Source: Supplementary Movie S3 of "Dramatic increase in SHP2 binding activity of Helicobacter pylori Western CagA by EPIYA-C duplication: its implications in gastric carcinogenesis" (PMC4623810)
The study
CagA is a bacterial protein delivered into stomach epithelial cells, where it is tyrosine-phosphorylated and can bind the host phosphatase SHP2. Western CagA carries a variable number of SHP2-binding segments called EPIYA-C. The authors compare CagA versions with different numbers of these segments, in binding tests with purified proteins and in AGS human gastric epithelial cells.

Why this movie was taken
It is one of three matched movies of AGS cells transiently transfected with a control vector (S1), CagA with one EPIYA-C segment (S2) or HA-tagged CagA with two EPIYA-C segments (CagA-ABCC; S3, this movie). Imaging is by differential interference contrast, in greyscale, with no fluorescent marker, so nothing in the image marks which cells express CagA. Single panel. Filming began 12 h after transfection, one frame every 3 min for 6 h (120 frames). No clock or scale bar is visible in the first and last frames, and the scale is not stated.

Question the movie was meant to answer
How do AGS cells transfected with two-segment CagA behave over 6 h, in particular in their migration, compared with the control and one-segment cells?

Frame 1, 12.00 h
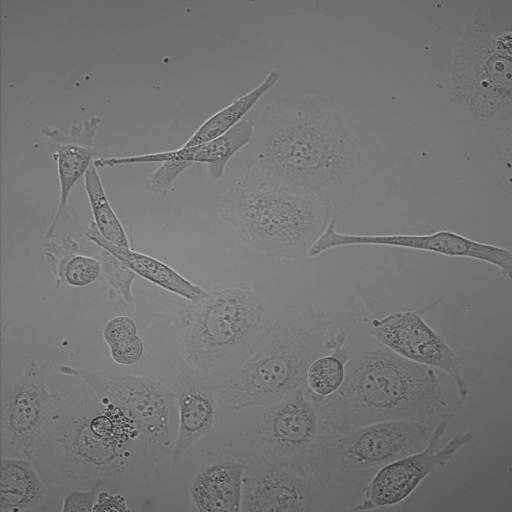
These AGS gastric epithelial cells, 12 h after transfection, are a mixed population in which spread, rounded and strongly elongated cells sit side by side. An AGS cell crawls by pushing out actin-driven lamellipodia, gripping the substrate through integrin focal adhesions, and using myosin contraction and adhesion release to bring up its rear. In other work, Src-family and Abl kinases phosphorylate CagA at its EPIYA motifs, and the C segments then recruit and activate SHP2, which dampens focal adhesion kinase and boosts Erk signalling. The result is the stretched "hummingbird" shape and greater motility. Two C segments could let one CagA engage both SH2 domains of SHP2 and bind it more tightly; the movie probes whether migration changes accordingly.

Several cells already have narrow bodies with long processes, including one drawn out toward a spread neighbour, as expected if trailing adhesions release poorly. They are probably CagA expressers, but transfection is transient and unmarked, and untransfected AGS cells can also elongate. Others lie flat, with nucleoli visible in broad, thin cytoplasm. A rounded two-lobed pair is probably finishing cytokinesis, so proliferation continues, while a vesicle-filled cluster may be a dying cell. A single frame cannot show speed or direction.

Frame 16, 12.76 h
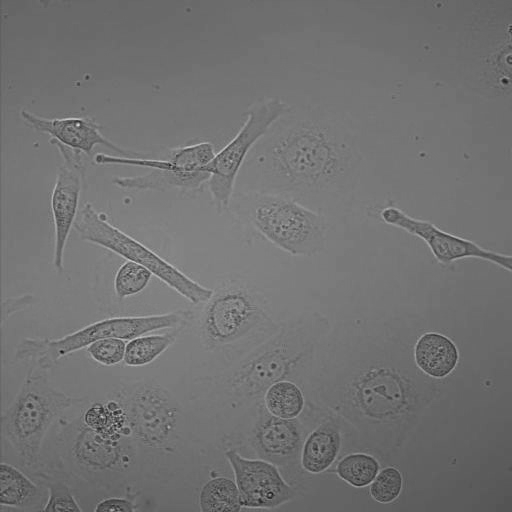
The motile AGS cells here move by repeated stretch and release, while their flat, spread neighbours barely shift. One elongated cell pushes a broad lamella ahead past its neighbour, passes its body through, then frees its thin tail and lengthens again beside the two newborn cells. Elsewhere, long processes hold or lengthen for over half an hour, then retract within about 9 min, leaving a compact body or knobbed end. Such sudden release suggests tension building against trailing adhesions until they detach, probably driven by myosin. SHP2-dependent loss of focal adhesion kinase activity could alter this cycle, but unmarked expression and no control here leave that open.

Elongation is also reversible: a compact cell travels up to the long one, and another becomes a spindle. The two-lobed pair did complete division and its daughters are respreading; another spindle cell rounded and then apparently split in two. A further rounded cell may be entering mitosis or simply detaching.

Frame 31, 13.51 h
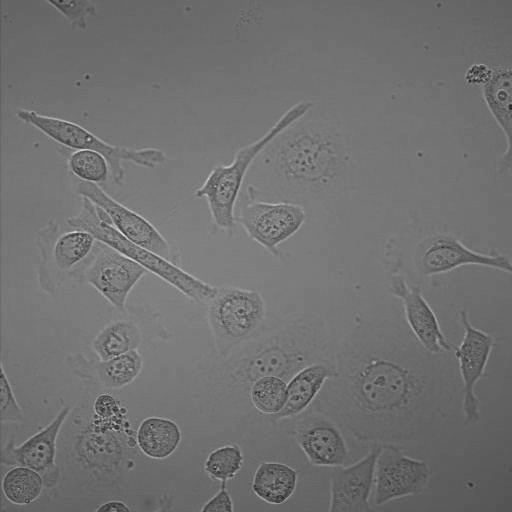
The AGS cells keep cycling between elongation and sudden release. Near the persistently long cell, the cell with the knobbed process retracts it within about 9 min and breaks its last link with the spindle-shaped neighbour. It then crawls over, re-elongates and aligns with the long cell. The other long cell holds its shape until 13.11 h, snaps into a compact, ruffling body by 13.26 h and also migrates there. Holding slowly and releasing fast fits tension on trailing adhesions, probably with stronger lamellipodial drive once they let go; whether two-segment CagA changes either step remains open.

Division also supplies elongated cells. A rounded cell splits by 13.01 h, confirming it was mitotic, and its daughters respread into spindles within about 25 min, so an elongated shape alone does not identify CagA expression. Not every flat cell is static either: one rounds up between 13.26 and 13.41 h, probably entering mitosis, and another draws in its lamella.

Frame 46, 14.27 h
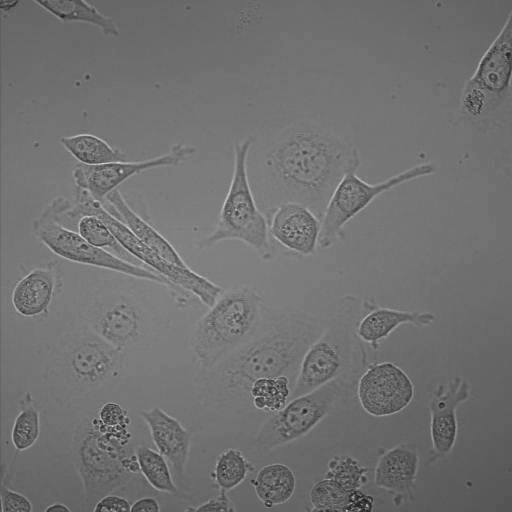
The AGS cells release their tails and then rebuild polarity. Between 13.61 and 13.76 h, three elongated cells lose a long process and become compact, so rupture of rear adhesions under tension remains the likely step. Each then stretches again over about 30 min: the upper-left cell follows its surviving lamella, while another moves toward the central flat cell, drawing out a new tail behind it. The persistently long cell holds its shape, and a broader neighbour lengthens alongside it. Release and re-elongation are thus a repeatable cycle, though the link to CagA-SHP2 is still untested here.

Rounding has two outcomes. Two round cells divide, by 13.56 and 13.76 h, and the later daughters respread, but another, beside a spindle cell, breaks into blebs by about 13.97 h, probably apoptosis. Blebbing alone does not prove death: near the lower edge two sisters of an earlier division bleb from about 13.56 h while still joined by a thin strand, and a further cell there starts blebbing at about 14.22 h. Meanwhile, the largest flat cell rounds up between 14.12 and 14.27 h and its nucleoli disappear, probably entering mitosis.

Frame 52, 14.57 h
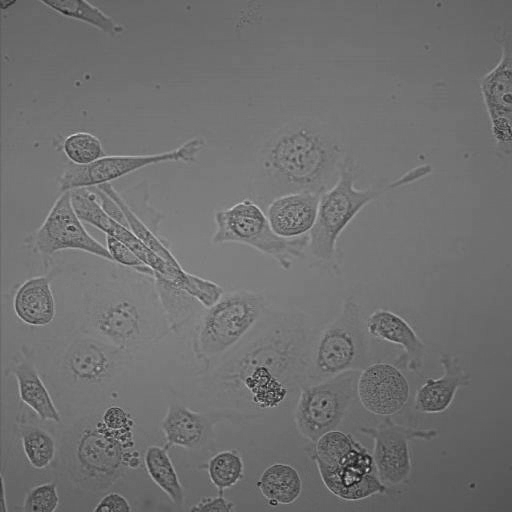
The motile AGS cells show tail release at different stages. The three-cornered central cell keeps its long process until 14.47 h, then loses it within 3 min and becomes a compact, ruffling body, now spreading a lamella beneath its neighbours. That suddenness again favours rupture of strained adhesions over gradual disassembly. The elongated cell to its right has broadened its body while its process thins to a narrow neck behind a still-anchored tip, probably a tail under tension about to fail.

Polarity does not always follow protrusion: the round cell below the long-cell bundle becomes angular and pointed, then rounds again by 14.57 h. The small upper-left spindle cell rounds within 3 min, more suggestive of adhesion loss than slower mitotic rounding.

The large rounded cell has not divided, consistent with mitosis before anaphase. Near the lower edge, the blebbing cell calms, keeping only a few blebs by 14.52 h, as a smooth, crescent-shaped cell bearing separate refractile debris moves up against it and hides it. Overlap explains this better than engulfment of apoptotic remains.

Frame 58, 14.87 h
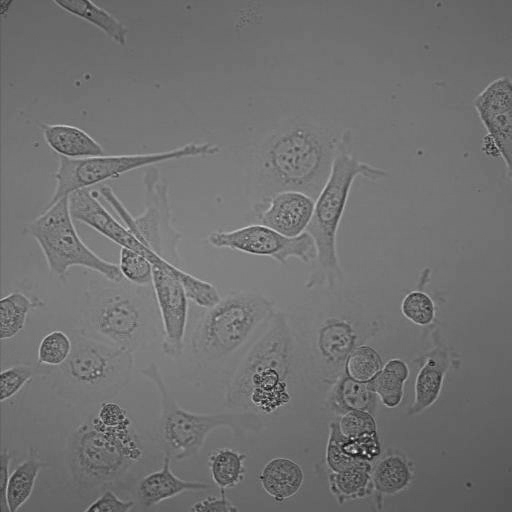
The large rounded AGS cell completes its division, confirming it was mitotic. It stays spherical until 14.67 h, is cleaved into two by 14.72 h, and the daughters then bleb and change shape strongly. This probably reflects a contractile cortex briefly outpacing its membrane attachment during cytokinesis. One daughter is round by 14.87 h; the other is still two-lobed, perhaps from a large bleb, though an abnormal further split is possible.

The strained tail of the central-right cell gives way as expected. It thins until 14.77 h, then retracts to a short stub within about 6 min while the body elongates along another axis. The spindle cell near the dividing pair draws out a process, then rounds between 14.72 and 14.82 h, leaving the process attached.

Re-elongation again follows release: the ruffling central cell becomes a spindle, and another extends away from the long-cell bundle. The small upper-left cell respreads undivided, supporting adhesion loss. A nucleated, blebbing cell separates from the lower side of the crescent-shaped cell by 14.87 h, while the refractile debris stays on the latter's edge, so two cells had overlapped there and engulfment remains unsupported.

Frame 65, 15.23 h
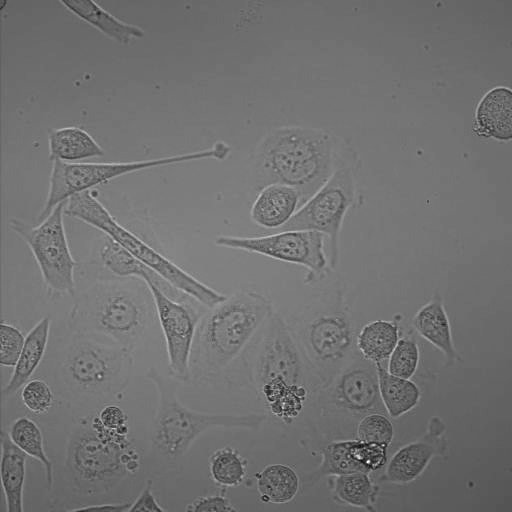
The dividing AGS pair is in late cytokinesis: the two-lobed daughter draws its lobe back in by 15.03 h, so the lobe was probably a large bleb and a further split is unlikely. The sisters now seem joined by a thin strand, probably the midbody bridge awaiting abscission. One is respreading while the other stays round and blebs.

Tail release remains abrupt. The tall central-right cell pulls up its lower end between 14.97 and 15.03 h, leaving retraction fibres, then spreads into a wedge and extends a new tail. The spindle cell beside the sisters stretches away from them, then recoils against them between 15.13 and 15.18 h. The cell that had rounded and left its process attached re-extends along it, then reverses polarity. The elongated cell just above the long-cell bundle stretches farther: its ruffled outer tip creeps outward and condenses into a knob.

A blebbing cell near the debris respreads with a new lamella, so blebbing alone does not mean apoptosis. The right-edge cell rounds over about 10 min, perhaps entering mitosis.

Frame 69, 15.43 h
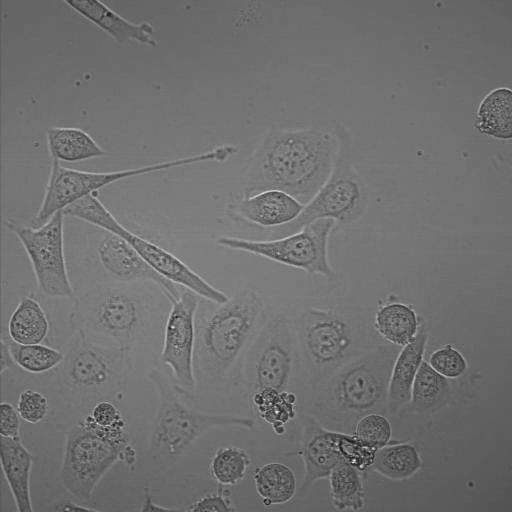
Several AGS cells lose their grip and round up in this interval, again by sudden release. The cell beside the debris cluster holds a forked process until 15.38 h, then becomes a compact oval within about 3 min. Over the same 3 min, a cell at the lower left loses its long tail. Slow holding followed by fast loss still favours failure of strained adhesions. The wedge beside the dividing sisters sheds its upper point first, then rounds as it moves down beside them, so its lower attachment probably served as the anchor toward which it contracted.

Other cells rebuild. The round cell beneath the flat central cell grows a lamella and points at both ends. Next to the round, blebbing sister, one neighbour elongates and another flattens at its far edge, while the strand from that sister is no longer visible; abscission is possible, but the elongating cell could hide it. The knob-tipped cell above the long-cell bundle keeps stretching, its tip edging outward while its nucleated body shifts the other way. The right-edge cell remains round and undivided.

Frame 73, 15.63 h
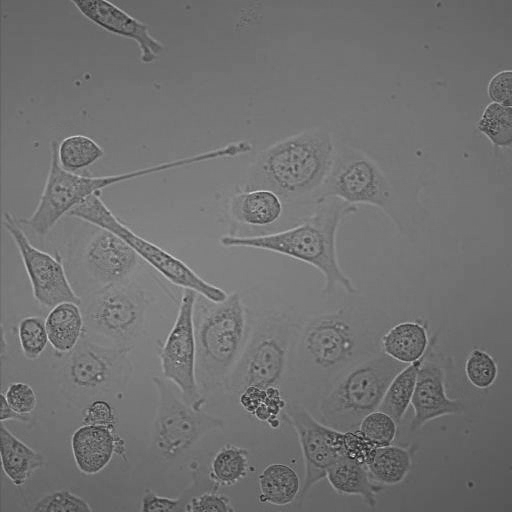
The right-edge AGS cell, round since about 15.0 h, probably divides. It is still single at 15.53 h, but two smaller bodies lie in its place by 15.58 h and one is already turning angular. The frame edge cuts the cell, so an arriving neighbour is not excluded. The flat cell beneath the lower-left debris instead draws in its margins over about 9 min. This is slower than tail release, so early mitotic rounding is plausible.

Adhesion release continues elsewhere. The two-pointed cell under the flat central cell rounds between 15.58 and 15.63 h, leaving a thin veil, while the broad cell below the long-cell bundle loses one upper corner and narrows toward its surviving attachment. Meanwhile, the flat central-right cell fans out a lamella and the three-cornered cell below it draws out a process. The knob-tipped cell above the bundle pushes its tip farther out as its process thins, so that process is a second, competing front rather than a passive trailing tail. The left-hand rounded pair swivels while staying in contact.

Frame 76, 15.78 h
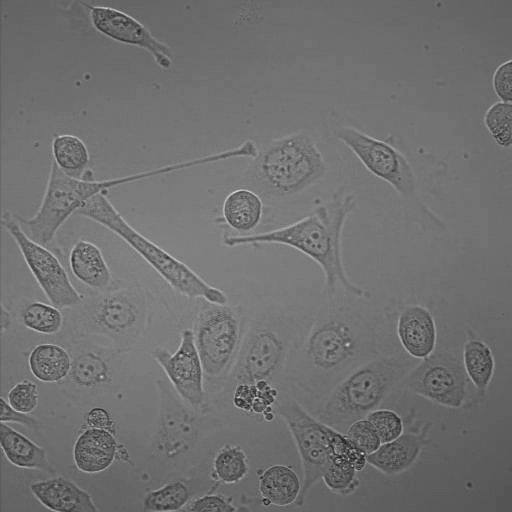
The AGS cells again lose attachments abruptly, and a flat cell now does so too. The broad, thin cell beneath the long-cell bundle pulls into a pointed compact body between 15.63 and 15.68 h, then draws in its point and becomes oval. That speed suggests failure of adhesions under cortical tension rather than slower mitotic rounding, so abrupt release is not limited to elongated cells. The spindle cell nearby holds its upper tip until 15.73 h, then retracts it within 3 min while its lower end stays extended. Near the debris, another spindle lets go of its upper contact between 15.68 and 15.73 h and recoils into a round body toward its lower anchor.

Polarity builds elsewhere: the fanned-out central-right cell becomes a spindle with a thin lamella or tail, and the far-right round cell lengthens. The left-hand pair finally parts by 15.78 h. The knob-tipped process above the bundle holds out, its knob opening into a small fan, probably renewed protrusion. The rounded cell beneath the lower-left debris has not divided, leaving mitosis possible.

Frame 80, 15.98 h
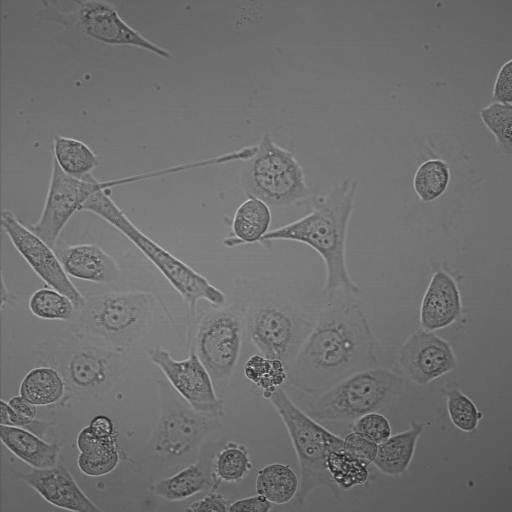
The central-right AGS spindle cell now goes through a full stretch-and-release cycle. It gives up its far tail, slides its body away and trails a long process behind until 15.93 h, then recoils into a compact body by 15.98 h. The body had already travelled before the tail failed, so front traction probably loaded the rear adhesions until they broke. By contrast, the cell at the upper edge spreads a broad front while its knobbed tail thins to a taper, its rear still attached.

The rounded cell beneath the lower-left debris divides. It stays single until 15.93 h and is cleaved by 15.98 h, confirming that its slow margin withdrawal was mitotic rounding.

Polarity remains unstable elsewhere. The far-right oval cell turns its point from its flat neighbour to one side, rounds, then points away; the spindle below it rounds by 15.93 h and re-lengthens. The long, thin process above the bundle thins further without retracting as the flat cell pulls in and grows pointed beside its tip. CagA's part remains untested here.

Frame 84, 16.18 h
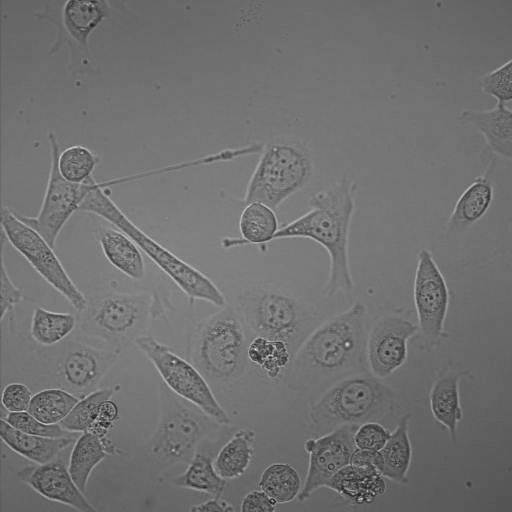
The newly divided lower-left AGS pair respreads, rebuilding adhesion and polarity after mitosis. The daughters stay round until 16.08 h, then turn angular; by 16.18 h one stretches against its rounded neighbour and the other is becoming a spindle. About 12 min after cleavage, elongation again appears without identifying CagA expression.

Tail release stays abrupt. The upper-edge cell loses its tapered rear between 15.98 and 16.03 h, while the spindle beside the lower-right debris holds its long process until 16.13 h, then recoils by 16.18 h, leaving a knobbed corner. Both fit strained adhesions failing.

Other cells repolarise. The compact central-right cell lengthens by 16.03 h and moves away, trailing a thin process that it later shortens; the oval cell below it becomes a two-pointed spindle. Another oval cell travels to the long-cell bundle and aligns alongside, perhaps guided by contact. In the long, thin process, the terminal swelling slips back toward the cell body by about half a flat-cell nuclear diameter while the tip stays in place, so cytoplasm is draining inward and the thin tip is left behind rather than newly extended.

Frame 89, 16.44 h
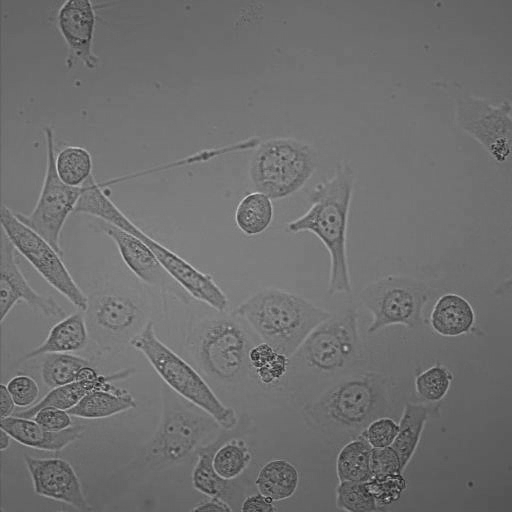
The AGS cells again trade anchorage for movement, with flat cells taking part. The three-cornered cell holds its process past the central round cell until 16.29 h, then recoils it to a short stub by 16.34 h, as expected for failing rear adhesions. In the debris-bearing group, the lower cell loses its tail by 16.29 h, swings round its upper contact and re-lengthens sideways. The flat cell above draws in its lamella and joins the group. The far-right oval cell keeps its tail outward and leaves the field by 16.34 h, so some cells travel persistently.

The right-hand spindle cell rounds more slowly, over about 9 min, perhaps entering mitosis, though detachment remains possible; its neighbour fans out.

The long, thin process still reaches its parent cell, and its swelling continues back toward the body, about half a flat-cell nuclear diameter more, while the tip barely moves. This suggests continued inward transport of cytoplasm or membrane along a process whose outer grip holds. CagA's contribution remains unresolved.

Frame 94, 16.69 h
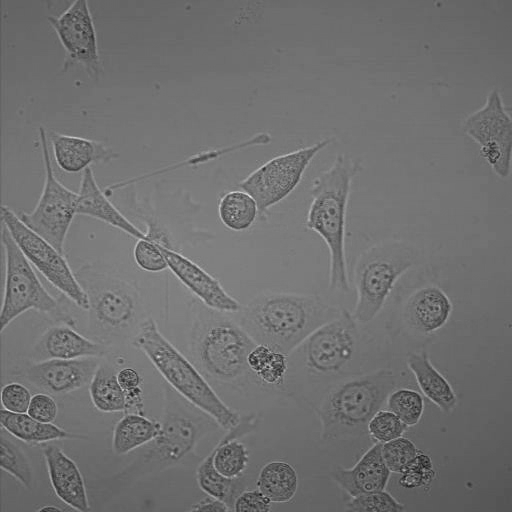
The AGS cells are repolarising in both flat and rounded states. The broad cell touching the central round cell gathers in its thin margins over about 12 min and draws out a long taper on the side away from its neighbour. So steady a withdrawal could be early mitotic rounding around one retained attachment, or directed remodelling of adhesions; it differs from the three-cornered cell's remaining side stub, which is lost within 3 min. The right-hand rounded cell flattens again undivided by 16.69 h, so detachment now explains its rounding better than mitosis. The small round cell below it becomes a spindle while its elongated neighbour shortens and rounds.

Contacts also loosen. The two debris-bearing cells move apart, stretching the debris between them, and a nearby cell swaps its tail from one side to the other. In the long-cell bundle, the aligned cell rounds by 16.64 h as a thin veil appears across the long cell, perhaps its lamella passing beneath.

The long, thin process parts from its parent cell: its inner end no longer reaches that cell after about 16.5 h and stops at a dark bead that was already there. The nucleated body stays behind, so the process is probably an anucleate fragment; its tip becomes knobbed and its swelling stops moving inward.

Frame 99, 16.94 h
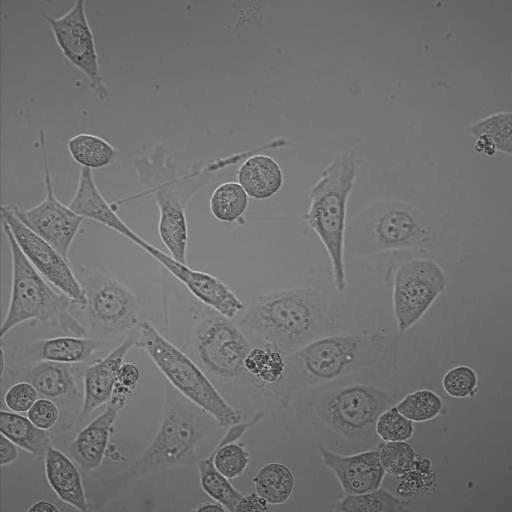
The aligned AGS cell crosses the long cell, confirming that last interval's thin veil was its own lamella. It spreads beyond the long cell, transfers its body across between 16.69 and 16.84 h, and becomes a spindle with a fan-shaped front. Probably the front's adhesions provide traction while contraction squeezes the body past its neighbour.

The broad cell beside the central round cell instead shrinks steadily, its taper thinning until it disappears by 16.89 h, leaving a sphere. Mitotic rounding now fits best, though no division has confirmed it.

Elsewhere, release stays abrupt: the right-hand spindle rounds between 16.79 and 16.84 h, and the upper-left cell loses its points within 3 min. The debris-bearing cells pull their shared debris apart, and the upper one then extends a process toward the large elongated cell.

The separated thin process now moves outward, swelling and tip together, reversing the earlier inward transport. No nucleated body lies at its inner end, where the strand stops at the dark bead, so it behaves like a severed but still motile fragment, unless a hidden thread remains.

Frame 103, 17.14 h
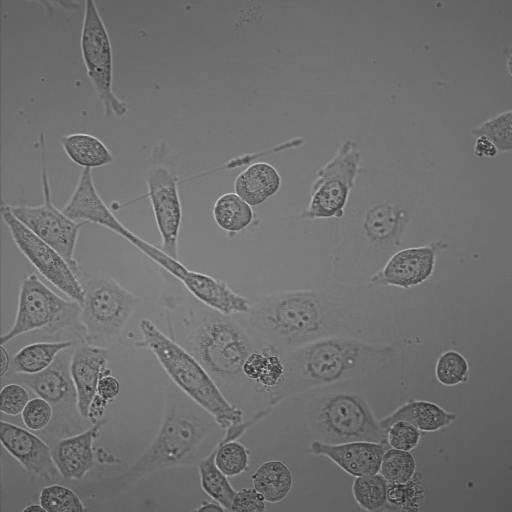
The AGS cells again convert failing attachments into new polarity. The tall central-right cell holds its long taper until 17.09 h, then recoils into a compact body by 17.14 h, toward its ruffled front. The left-hand triangular cell likewise drops its upper process between 17.04 and 17.09 h, fitting rupture of tensed adhesions. The broad cell below and right of the tall one loses its lower point within 3 min, then becomes a two-pointed spindle on a new axis within about 9 min.

The fan-fronted spindle cell pulls its body up across the thin process, its rear still anchored, again suggesting front traction. The separated process moves its swelling and tip outward while its inner strand stays tethered at the dark bead, which supports an autonomous motile fragment without proving it.

The upper debris-bearing cell's new process thins and vanishes by 17.04 h, so that contact was only transient. The larger central round cell looks slightly two-lobed at 17.14 h, possibly beginning cytokinesis. CagA's contribution remains unresolved.

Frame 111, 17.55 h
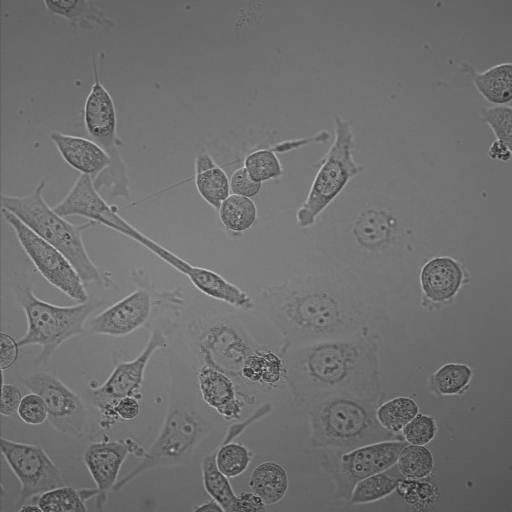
The larger central round AGS cell divides, confirming that its slow withdrawal was mitotic rounding. Two bodies are separate by 17.19 h. One briefly becomes irregular and ruffled, probably from cortical contraction, then squares off while its sister stays round.

Interphase cells keep releasing under tension. The large elongated cell holds its full length until 17.45 h, then within 3 min recoils toward its lower end into a compact, blebbing body, so its upper attachment probably failed first. The upper-left cell recoils in the same 3 min, toward its spreading lamella. The fan-fronted spindle had freed its rear from the long cell just before, between 17.39 and 17.45 h, and ends beside the dividing group, fitting front traction.

The debris-bearing cell pulls in its lower end, rounds, then extends a new process while carrying its debris along. The fragment reading strengthens as the thin process's swelling and tip keep advancing while its strand stays tethered at the bead. The right-hand spindle rounds by 17.29 h and stays round, perhaps entering mitosis.

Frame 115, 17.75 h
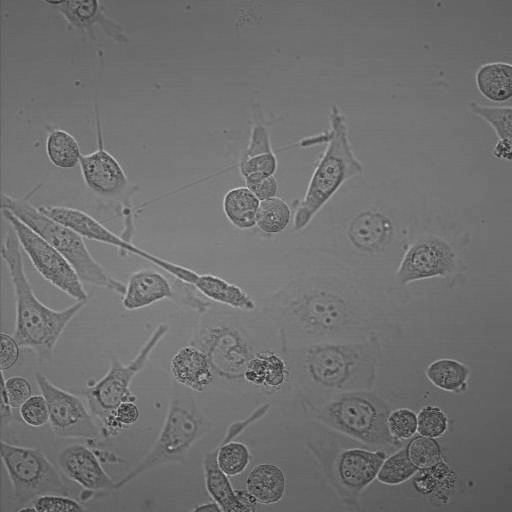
The AGS cells again release under tension, often toward a new front. The broad cell beneath the long spindle keeps its tapered rear until 17.70 h, then recoils within 3 min into a compact body, toward the thin lamella it had already spread ahead. The long spindle loses its upper corner between 17.65 and 17.70 h but stays elongated, so failure at one attachment need not collapse a cell. The upper-left spindle crawls down behind its lamella while its anchored tail thins, again fitting front traction.

The right-hand cell I suspected of entering mitosis respreads undivided, so its rounding was probably detachment. Among the clustered cells, the squared-off one, probably a new daughter, grows a lamella away from the group, while the pointed cell beside it rounds after 17.70 h. The blebbing cell by the debris becomes spherical; stress or apoptosis is possible.

The thin process's swelling compacts toward its tip at the tall cell, lengthening the strand behind it, consistent with a fragment contracting toward its front.

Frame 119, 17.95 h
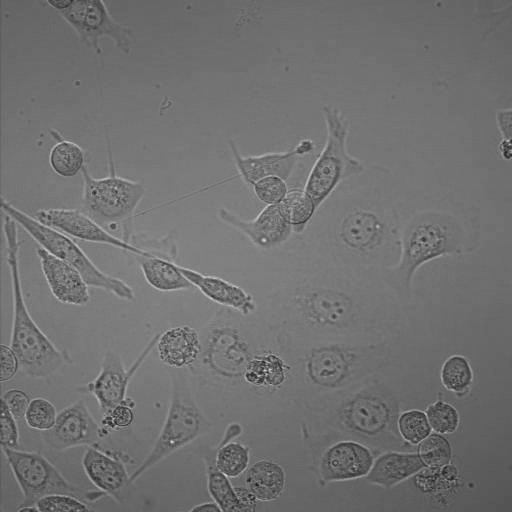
The AGS cells end the sequence still converting released or rounded states into new polarity. In the central cluster, the probable daughter fans out, then draws sideways into a pointed, spread cell, while a larger round cell polarises with a process on the opposite side by 17.90 h. The compact cell beneath the long spindle loses its earlier lamella, slides alongside and sends a thin veil out beyond the spindle, probably passing under it.

Release stays abrupt. The left-hand triangular cell loses its side process within 3 min, and the spindle above it sheds its upper end between 17.85 and 17.90 h, then shortens. The thin process holds at the tall cell until 17.90 h, then recoils into a knob, so its front grip failed; a fragment remains plausible but unproven.

The blebbing sphere does not respread, keeping apoptosis possible. This movie shows dynamic stretch-and-release migration, but only the matched movies can link it to two-segment CagA.

